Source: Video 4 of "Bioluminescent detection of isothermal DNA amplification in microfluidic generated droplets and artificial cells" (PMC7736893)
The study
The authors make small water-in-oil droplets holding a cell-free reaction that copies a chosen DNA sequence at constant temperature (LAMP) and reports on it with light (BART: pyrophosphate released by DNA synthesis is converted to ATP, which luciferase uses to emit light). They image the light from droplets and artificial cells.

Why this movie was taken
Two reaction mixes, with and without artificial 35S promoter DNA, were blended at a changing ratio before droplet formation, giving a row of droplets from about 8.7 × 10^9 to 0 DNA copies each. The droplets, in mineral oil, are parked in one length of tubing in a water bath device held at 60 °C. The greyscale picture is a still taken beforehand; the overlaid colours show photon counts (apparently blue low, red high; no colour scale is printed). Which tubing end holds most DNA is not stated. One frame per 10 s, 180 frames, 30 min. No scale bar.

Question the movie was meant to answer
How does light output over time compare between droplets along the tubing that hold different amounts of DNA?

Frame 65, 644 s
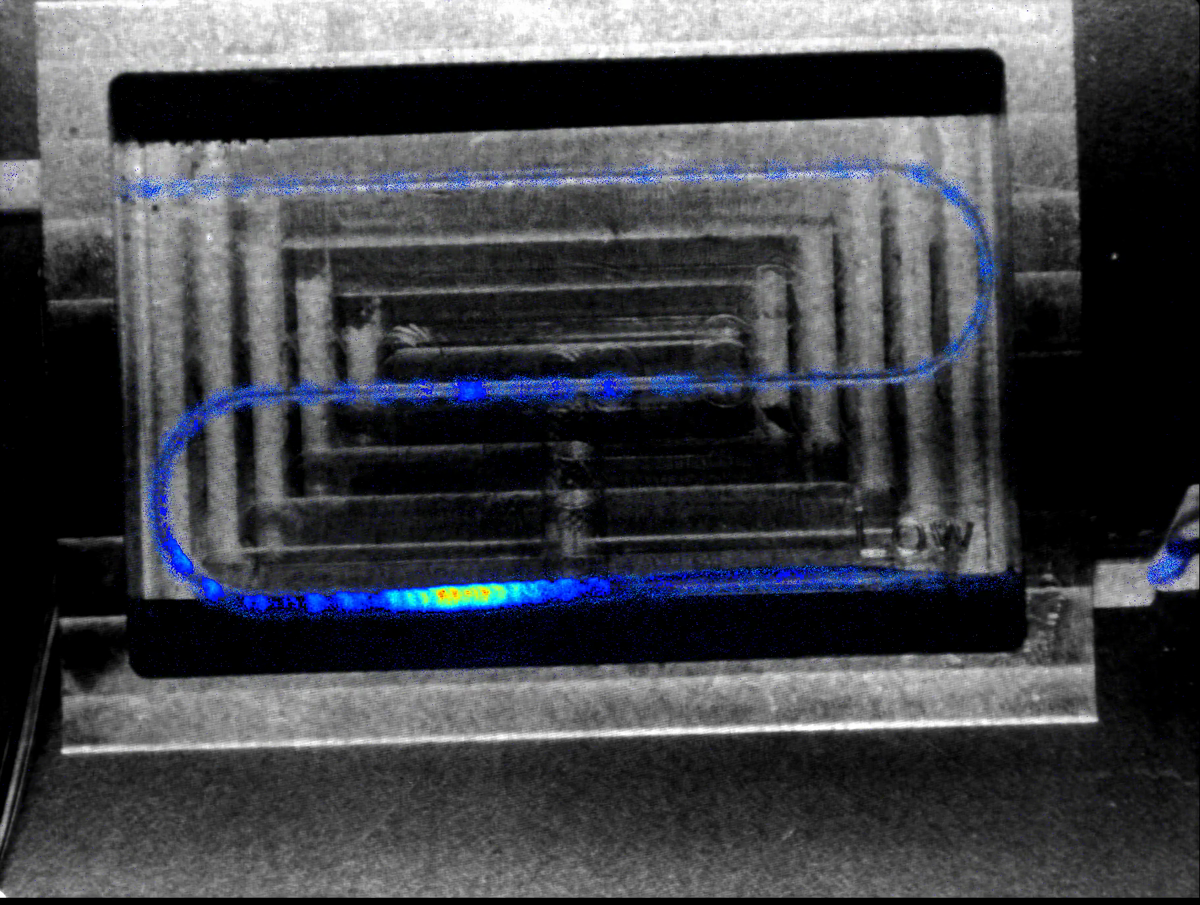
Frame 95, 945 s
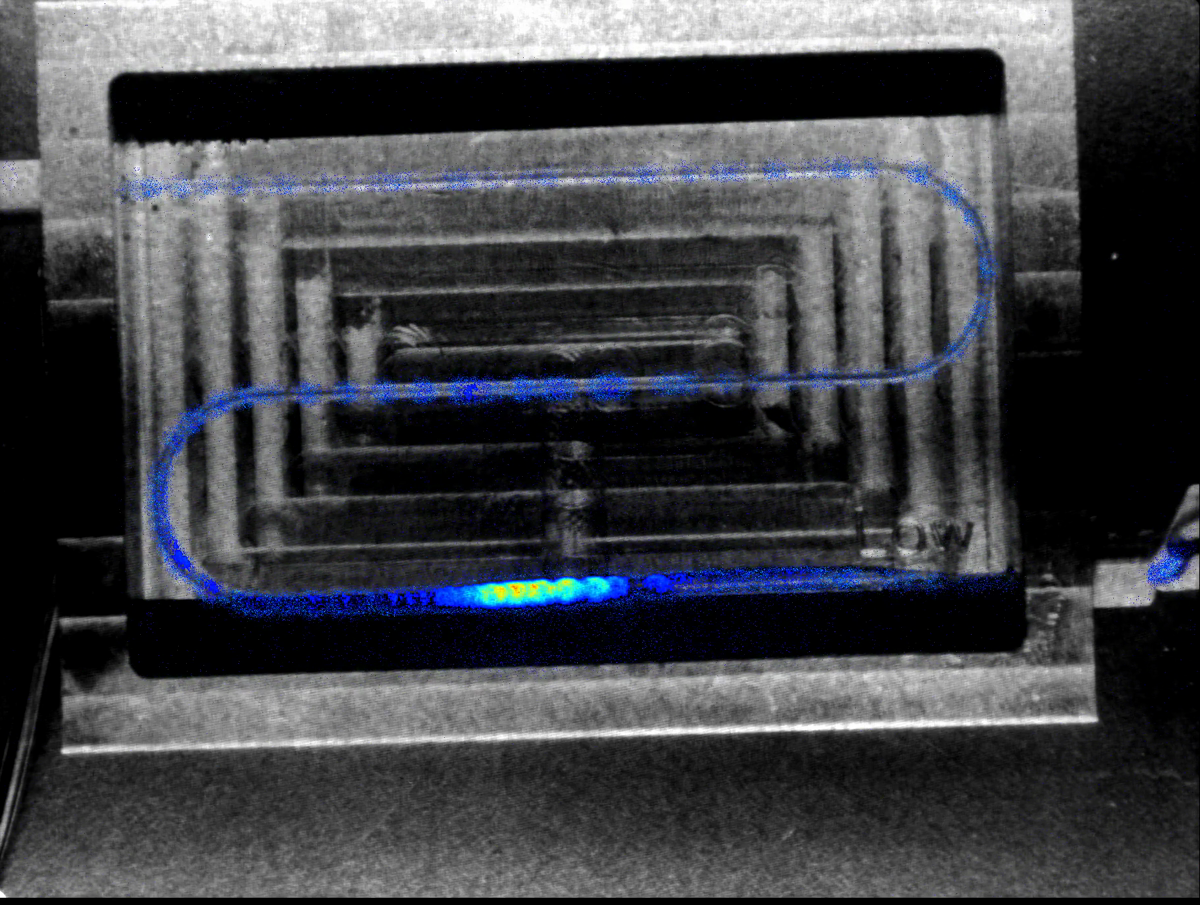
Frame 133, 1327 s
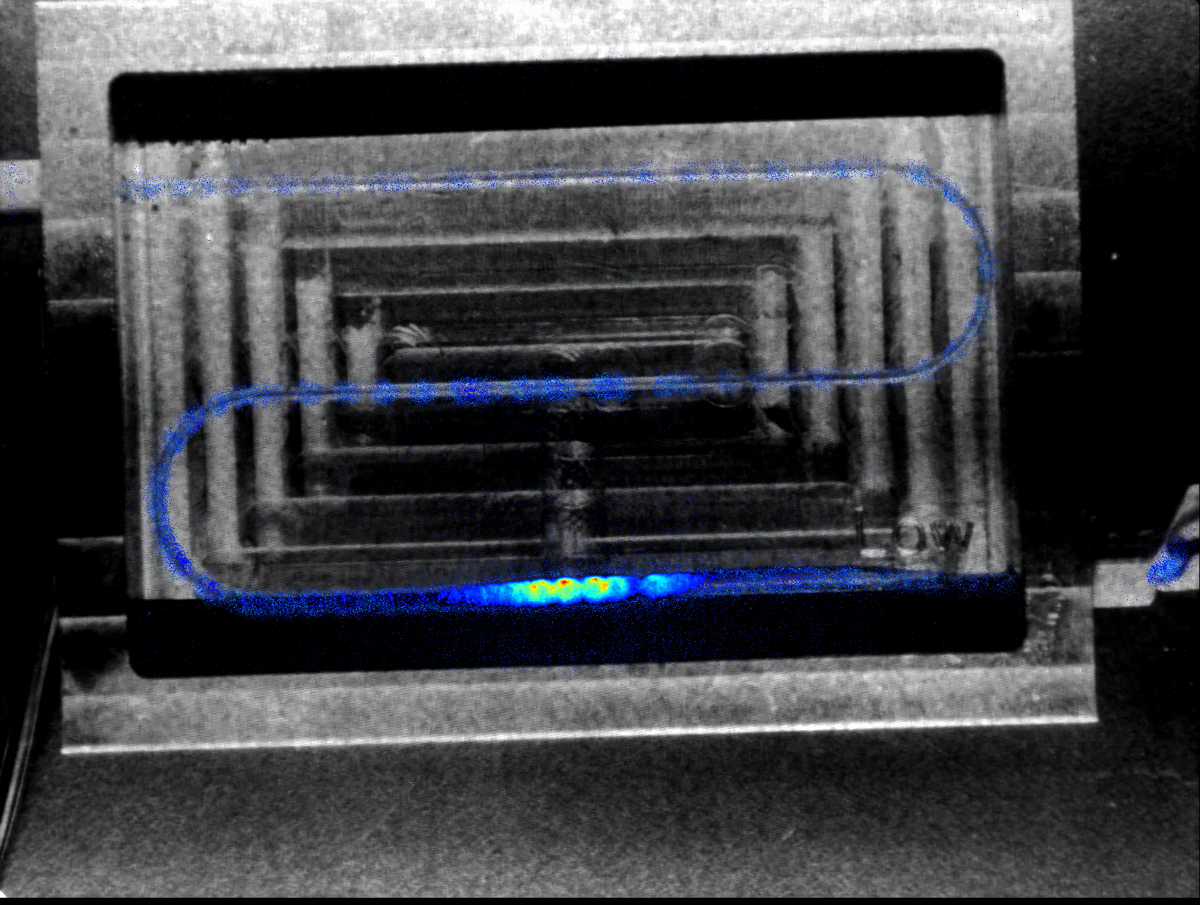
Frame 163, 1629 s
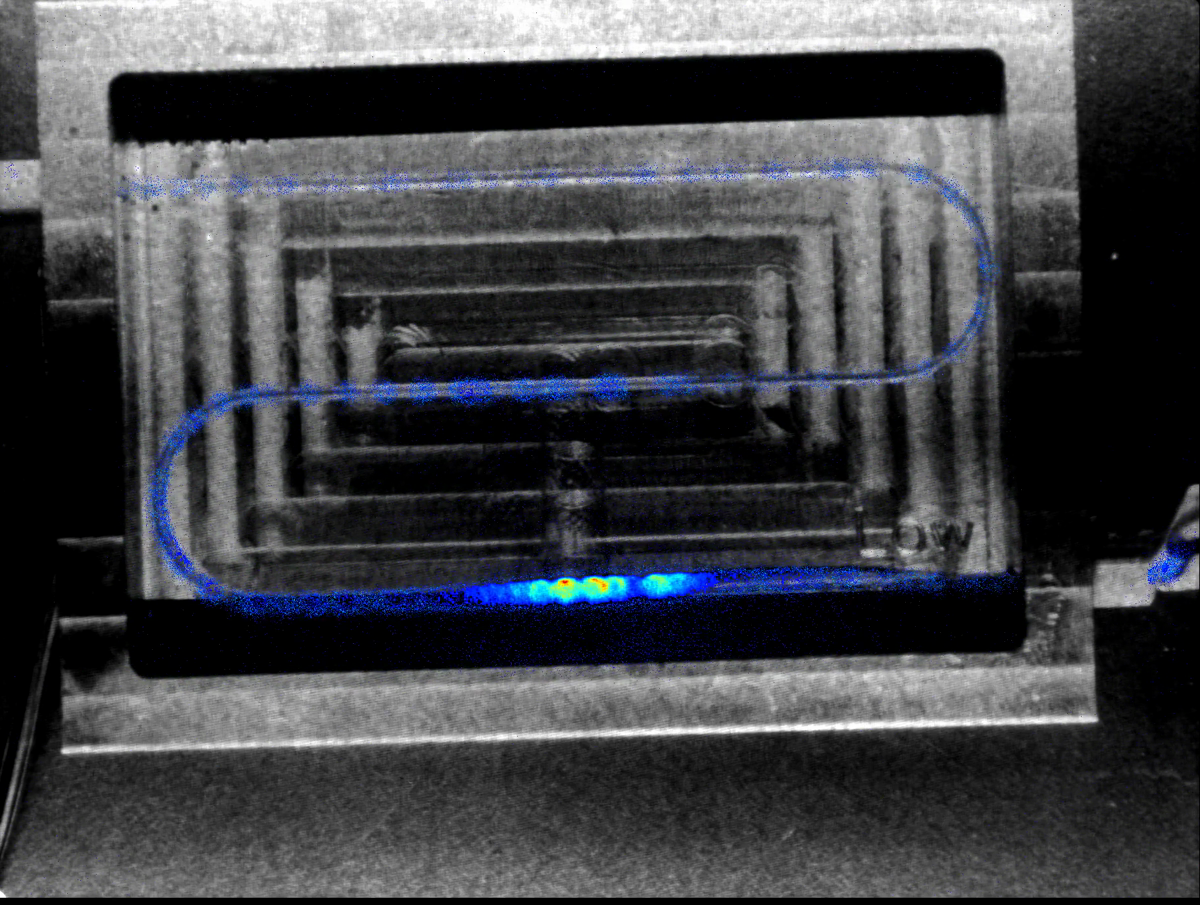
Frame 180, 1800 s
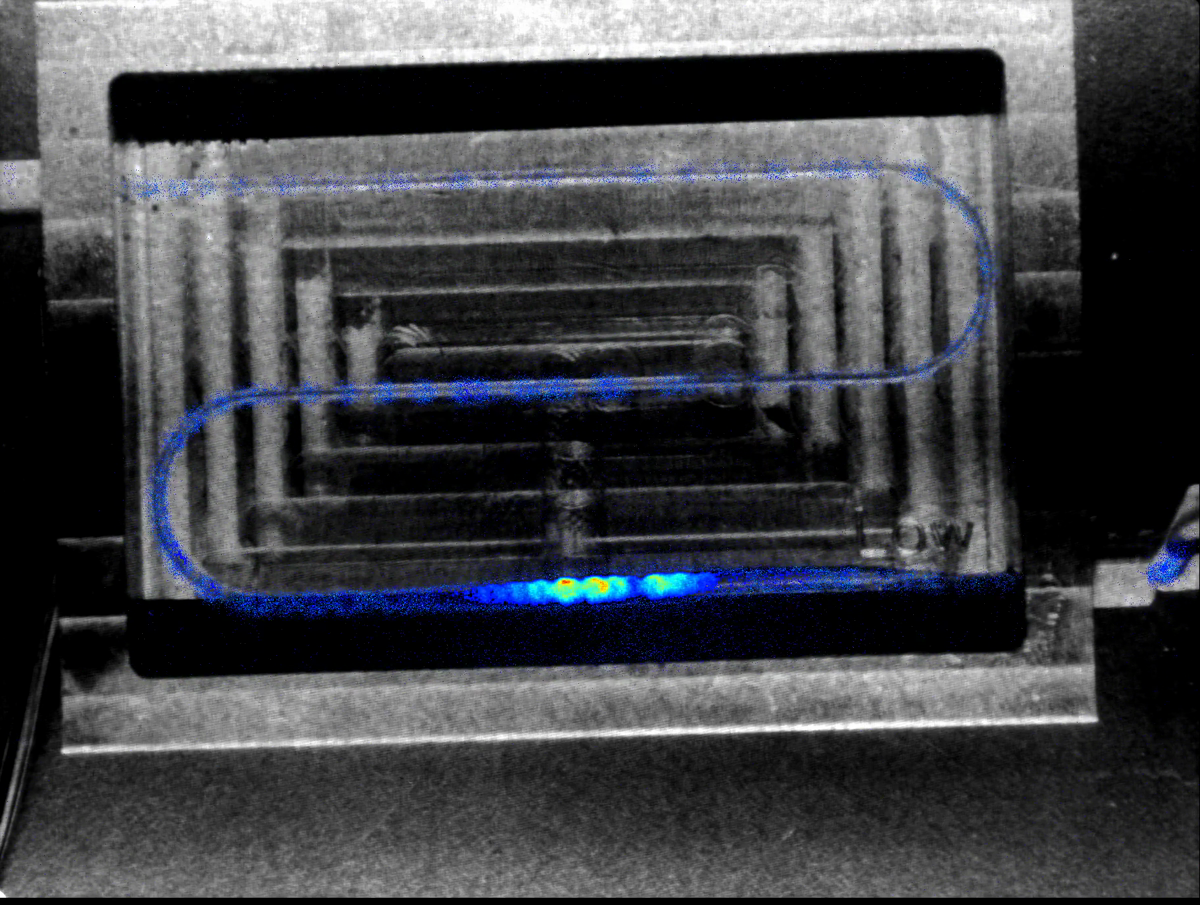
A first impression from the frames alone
Last reactors stay lit for many minutes and never show the BART switch-off. Seen: from about 865 s to 1800 s a small group in the far run holds high counts with only slow exchange between members, and the two central droplets are nearly constant over the last three minutes. Outer-run droplets lost most of their light in 20-40 s. Established: lower copy number is expected mainly to delay a LAMP-BART peak, while broad peaks without switch-off have been linked to extra APS or non-specific amplification (PMC2994769). Inference: these droplets may sit in a near-balanced state in which slow pyrophosphate release is converted without APS running out, or they may be spending a large ATP store, or amplification may have stalled part way. Slower synthesis at low template is not explained by simple exponential amplification.

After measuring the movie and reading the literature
Some DNA-copying droplets glow on without switching off
Along one row of droplets with less and less starting DNA, the light flash becomes wider until a few droplets near the low-DNA end hold a steady glow that has not switched off by 30 minutes; the source paper already plots this but does not explain it.

No test of mechanism was possible: the movie records light only, from one tube, and stops at 30 min.

In LAMP-BART, copying DNA releases pyrophosphate, which is turned into ATP and then light. When the APS needed for that step runs out, free pyrophosphate blocks luciferase and the light switches off. The first reader noticed that the last responding droplets stay lit.

That is really there. Of 22 sampled positions along the far run, 6 (about three droplets) average at least 0.95 of their maximum from 25 to 29.5 min. Ten others peaked and fell to half, two are part-way down, and four are still rising. By contrast, 35 of 35 sampled positions on the outer and middle runs lost half their light within 70 s. Clipping and frozen frames do not explain it. The reader's wording needs narrowing: the lit group shifts with time, and "never" means "not within 30 minutes".

The plateau ends a continuous series. From x=260 to 410, time above 75% of peak grows from 1.8 to 11.8 min; from x=260 to 395 the fall stretches about eight-fold while the rise less than doubles. This speaks against simple delay and against one constant slower rate. A toy model in which synthesis decelerates, so that pyrophosphate barely reaches the APS supply, gives that trend but not the measured ratios or the delayed onset. I hold it at about 45%. Near-balance remains possible (25%).

Several results cut against any simple low-template story. Two of sixteen template-free droplets in Video 1 doubled slowly without switching off, although the low-DNA end of this tube stays dark. Fig. S1 shows sharp peaks as late as 35-42 min from about four copies, with another target. The low end loses light early, unlike the Video 1 control, so the two mixes may have differed in more than DNA.

The paper plots this. Fig. 4b-iv shows about four of twenty curves flat to 30 min, and the text says peaks became slower and then not observable in the time frame. Fig. S5 marks the far run's end "Low", and Fig. S9 shows high total counts in the same zone. No mechanism is given. The nearest mechanism in print is PMC2994769, where raising APS gives broad light beyond 60 min.

So the observation is sound but already in a figure, with a known chemical route. What is left is why synthesis slows; a DNA dye and a longer recording would address it. Interest is low.

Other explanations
1. Near-balance, slow pyrophosphate release against ATP use, APS still in hand: about 25%. For: flat to 3-4% at x=450-475 over frames 161-178. Against: a single constant rate should stretch rise and fall alike, and it does not. Slow luciferase loss offsetting ATP gain could mimic it.

2. Non-specific or trace-template amplification: about 13%. For: 2 of 16 no-template droplets in Video 1 brighten slowly without switch-off; a few Fig. S1 traces creep up late. Against: here the zero-DNA end stays dark, and the plateau is continuous with peaking droplets.

3. Mixes differing in more than DNA, or temperature differences along the bath: about 10%. For: the low end loses about four-fold of its light in 5-8 min while Video 1 controls stay lit; glycerol was added pre-heated. Against: no direct evidence.

4. Low copy number merely delays a normal peak: about 5%. For: later onset. Against: several-fold widening, and sharp peaks as late as 35-42 min at about 4 copies in Fig. S1 (NOSt target, not 35Sp).

5. Clipping, rescaling, frozen frames or blending of neighbours as the whole cause: about 2%. Blending does affect exact widths.

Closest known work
Nearest: PMC7736893 (source, opened): the same traces in Fig. 4b-iv. Left over: naming the plateau, measuring that fall stretches more than rise, and a cause.
Nearest mechanism: PMC2994769 (opened): bulk LAMP-BART with high APS gives broad peaks that stay above background at 60 min. Same: lost switch-off. Differs: APS raised at fixed template (10^7 copies); here APS fixed and template falls. In the passages read I did not find broad peaks linked to non-specific amplification, as the first reader stated.
PMC6976701 (keyword): low-copy LAMP-BART timing variance; no plateau in passages read.
PMC6279926 (keyword): slower assays with sub-optimal primers; no plateau in passages read.
PMC3388468 (keyword): similar recipe, 250 uM APS; no plateau in passages read.
PMC9138685 (keyword): LAMP growth rate set by primers, enzyme and dNTP when template is scarce; does not predict slower growth at low template.

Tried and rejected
- Scaling traces by half-rise time: rises roughly align, falls do not.
- Half-rise time against position, logarithmic or inverse law: rms 2.5 and 2.3 min, no discrimination, and bad positions were included; no weight given.
- Rise width against half-rise time, r = 0.61: also included the bad positions, not used.
- Wave passing between droplets: the half-rise front covers 300 px in about 18 min, some 30-36 mm from the scale bar or the Fig. S5 dimension, too fast for diffusion (inference).
- Clipping and frozen frames: rejected.
- First outer-run measurement used wrong rows; repeated correctly in a check. The a check crop missed most of the tube.
- "Low copy" is unproven: the programmed ramp is linear, so plateau droplets may still hold many copies.
- Videos 1 and 2 differ in length from the supplement list (180 and 60 frames); the list's durations look swapped, the content matches Fig. 2a and 2b.

